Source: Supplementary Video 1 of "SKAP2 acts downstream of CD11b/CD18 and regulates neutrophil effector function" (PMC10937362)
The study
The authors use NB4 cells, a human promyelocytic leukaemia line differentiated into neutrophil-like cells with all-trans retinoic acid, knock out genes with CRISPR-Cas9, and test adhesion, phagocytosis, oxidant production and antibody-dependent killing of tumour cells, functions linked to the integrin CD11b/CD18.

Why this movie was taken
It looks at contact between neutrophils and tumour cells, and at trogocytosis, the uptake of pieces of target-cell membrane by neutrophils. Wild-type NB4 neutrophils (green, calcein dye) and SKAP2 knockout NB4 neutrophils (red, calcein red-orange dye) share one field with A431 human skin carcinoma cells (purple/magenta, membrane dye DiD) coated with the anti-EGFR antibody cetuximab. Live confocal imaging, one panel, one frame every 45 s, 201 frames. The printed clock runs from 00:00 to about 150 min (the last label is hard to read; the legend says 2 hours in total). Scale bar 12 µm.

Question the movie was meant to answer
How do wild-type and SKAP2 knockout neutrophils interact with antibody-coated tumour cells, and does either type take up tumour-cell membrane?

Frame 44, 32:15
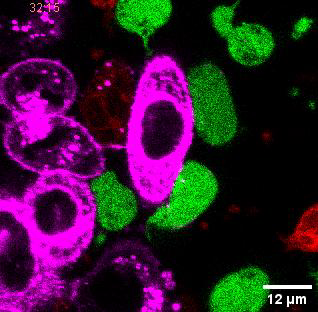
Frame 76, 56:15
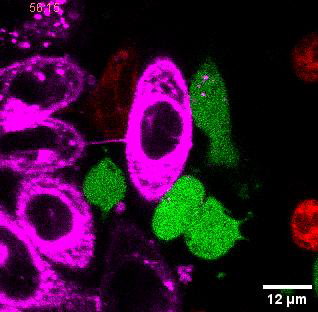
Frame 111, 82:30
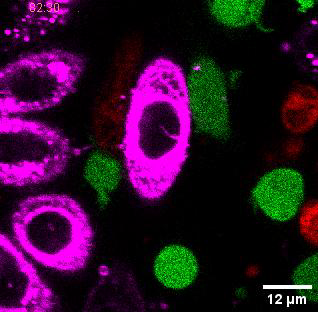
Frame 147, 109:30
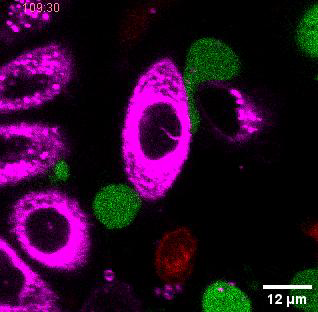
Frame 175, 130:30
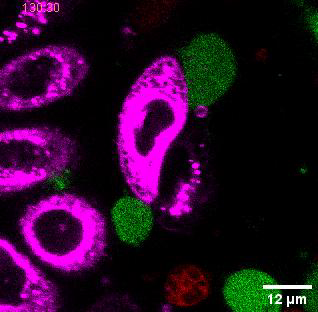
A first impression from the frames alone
DiD-ringed vesicle seems to travel out and back along the fibre and shrinks. Seen: at 60:00 and 63:45 a hollow DiD ring about 3 µm wide sits at the daughter's rim. At 68:15 it lies roughly 5 µm out along the fibre, at 72:45 closer to the rim, at 76:30 further out again, and from 81:00 near the rim. It looks smaller from about 76:30 and is a small bud by 93:45. A separate thickening appears near the central target at 72:45 and 81:00-82:30. Inference: the vesicle may move both ways, or be carried as the fibre changes length, and lose membrane or volume into the fibre. That would differ from a migrasome simply left behind on a retraction fibre. More than one vesicle could give the same picture.

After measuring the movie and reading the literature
Membrane beads move one-way along a thread
Along one thin thread joining a newly divided tumour cell to its neighbour, three membrane beads appeared one after another and two of them moved towards the neighbour; the apparent return trip came from mistaking successive beads for one, and neither bead was seen to arrive.

This rests on one fibre in one movie: three beads, two of which moved outward, none seen to arrive. The tests that would settle arrival, continuity and driving force (z-stacks, faster frames, cargo and cytoskeletal labels) cannot be run here, and the other two movies contain no tumour cells.

A rounded, mitotic A431 cell is joined to a neighbour by thin DiD-stained fibres at the start; it divides at about frames 24-28, and a fibre in that gap is seen repeatedly afterwards. Around forty minutes after division a hollow ring forms where the fibre meets the nearer daughter.

The first reader thought this ring went out, returned and shrank. The outward journey is real. The first bead runs from 9.4 to 4.0 µm from the central cell over frames 84-94, at 0.61 µm/min, with fibre on both sides. The return is not: in frames 93-94 a second bead is already at the rim while the first is still out. The second runs from 10.9 to 5.4 µm over frames 97-104. By 103 a third sits at the rim, and it stays as the small bud of 93:45. The sampled stills mixed different beads, which was the first reader's own refutation test.

Some measurements cut the other way. The second bead's fitted width narrows from 2.2 to 1.2 µm late in its run, so shrinkage or defocus of that bead is possible. Single steps follow field jitter, so only whole runs count. The second bead moves with a touching green neutrophil, so pushing may explain it; this fits the first bead less well. My attempts at a stationary control ring failed.

The endings are unresolved. After the first bead is lost, the fibre is thick beside the central cell (frames 97-99), but it was brighter there before the bead left too (frame 80). After the second is lost, a blob lies there at 108-109. Merging, flattening into the fibre, neutrophil uptake or unrelated swellings all remain open.

The source paper's passages discuss only trogocytosis; Supplementary Figure 3E prints frame 99 with the bead unmarked. Moving puncta and swellings on retraction fibres and tubes are known (PMC9950420), as are gondolas that fuse and one-way membrane traffic between cancer cells. What remains new is the setting: beads in turn on a fibre from a just-divided cell to a non-sister neighbour. Cause and delivery are untested.

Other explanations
1. One vesicle going out and back, shrinking (first reader). Against: two beads in one frame at 93-94 and 103-104. Small reversals exist and are field-jitter sized: V1 -0.6 µm in the lab frame at 90-91 but only 0.1 µm against the target edge; V2 -1.7 µm in the lab frame at 103-104 but 0.3 µm against the target edge. 0.03.
2. Fibre length change, drift or the daughter's rim. Against: displacement persists against both cell edges. For: step-to-step motion follows field jitter (correlation with target edge 0.68 for V1, 0.86 for V2, 0.97 for V3), so only whole runs count. 0.04.
3. Neutrophil pushes or pulls the beads. V2: plausible; green signal lies beside it in frames 99-103 and the green centroid moves the same way (0.96 µm/min, rho 0.90; step correlation 0.75, p 0.052). V1: weaker; green centroid slope 0.16 [-0.12,0.57], tip rho 0.57 (p 0.066), visible contact at 94. A dim red neutrophil also overlies the fibre. 0.35 for V2, 0.1 for V1.
4. Neutrophils take the beads at 95 and 105 and the later swellings are unrelated. Green protrusions reach the bead site at 94 and 105; no bead-sized DiD body was seen in the green cell in the frames viewed, but uptake was not quantified. 0.25.
5. Motor-driven cargo in an open nanotube: direction fits; continuity untested. 0.2.
6. Ordinary bead left on a retraction fibre: fits V3, not the V1 or V2 runs.

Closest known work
Nearest: PMC9950420 (opened in passages). Same: puncta move along retraction fibres and coalesce into swellings; tension-induced swellings move along tubes; some migrasomes shrink back. Differs: migrating NRK cells and biomimetic tubes, not a fibre from a divided cell to a neighbour.
PMC6627088 (opened in passages): gondola-like blebs travel on tethers of giant vesicles and finally fuse; gondolas between urothelial cells. Differs: no post-mitotic fibre or successive beads in the passages read.
PMC5591308 (opened in passages): membrane constituents move one way on nanotubes between breast cancer cells at 2.7 ± 0.3 µm/min, read as motor driven; transfer not established. Differs: 2-4 times faster.
PMC11900186 (opened in passages): tube-arm bulges shrink, move into and merge with the junctional bulge.
PMC7226329, PMC9806176, PMC7617726 (opened): passages returned gave no such beads. Others seen only as search openings.
Left as new: only the setting, 2 beads in turn on 1 fibre from a just-divided carcinoma cell to a non-sister neighbour.

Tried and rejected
Automatic LoG blob detection split rings into arcs and gave unstable daughter edges; replaced by hand-seeded circle fits, so bead identity rests on my seeds plus the two-bead frames. The opening-based daughter edge in a check failed (jumps, NaN), so 'fromD' there is unused; the shoulder edge of a check replaces it. Integrated DiD as proof that V1 becomes the thickening: about 17,000-24,000 for V1 in frames 84-93 and 10,300 at 94, against 9,800-15,600 for the thickening; contaminated by neighbouring membrane and focus, so not evidence. Other rings as stationary controls: bottom ring moved 8.6 µm net (it sits on a cell tip); right-hand ring 3.2 and 3.7 µm net with a suspect late track. No stationary control was therefore obtained.

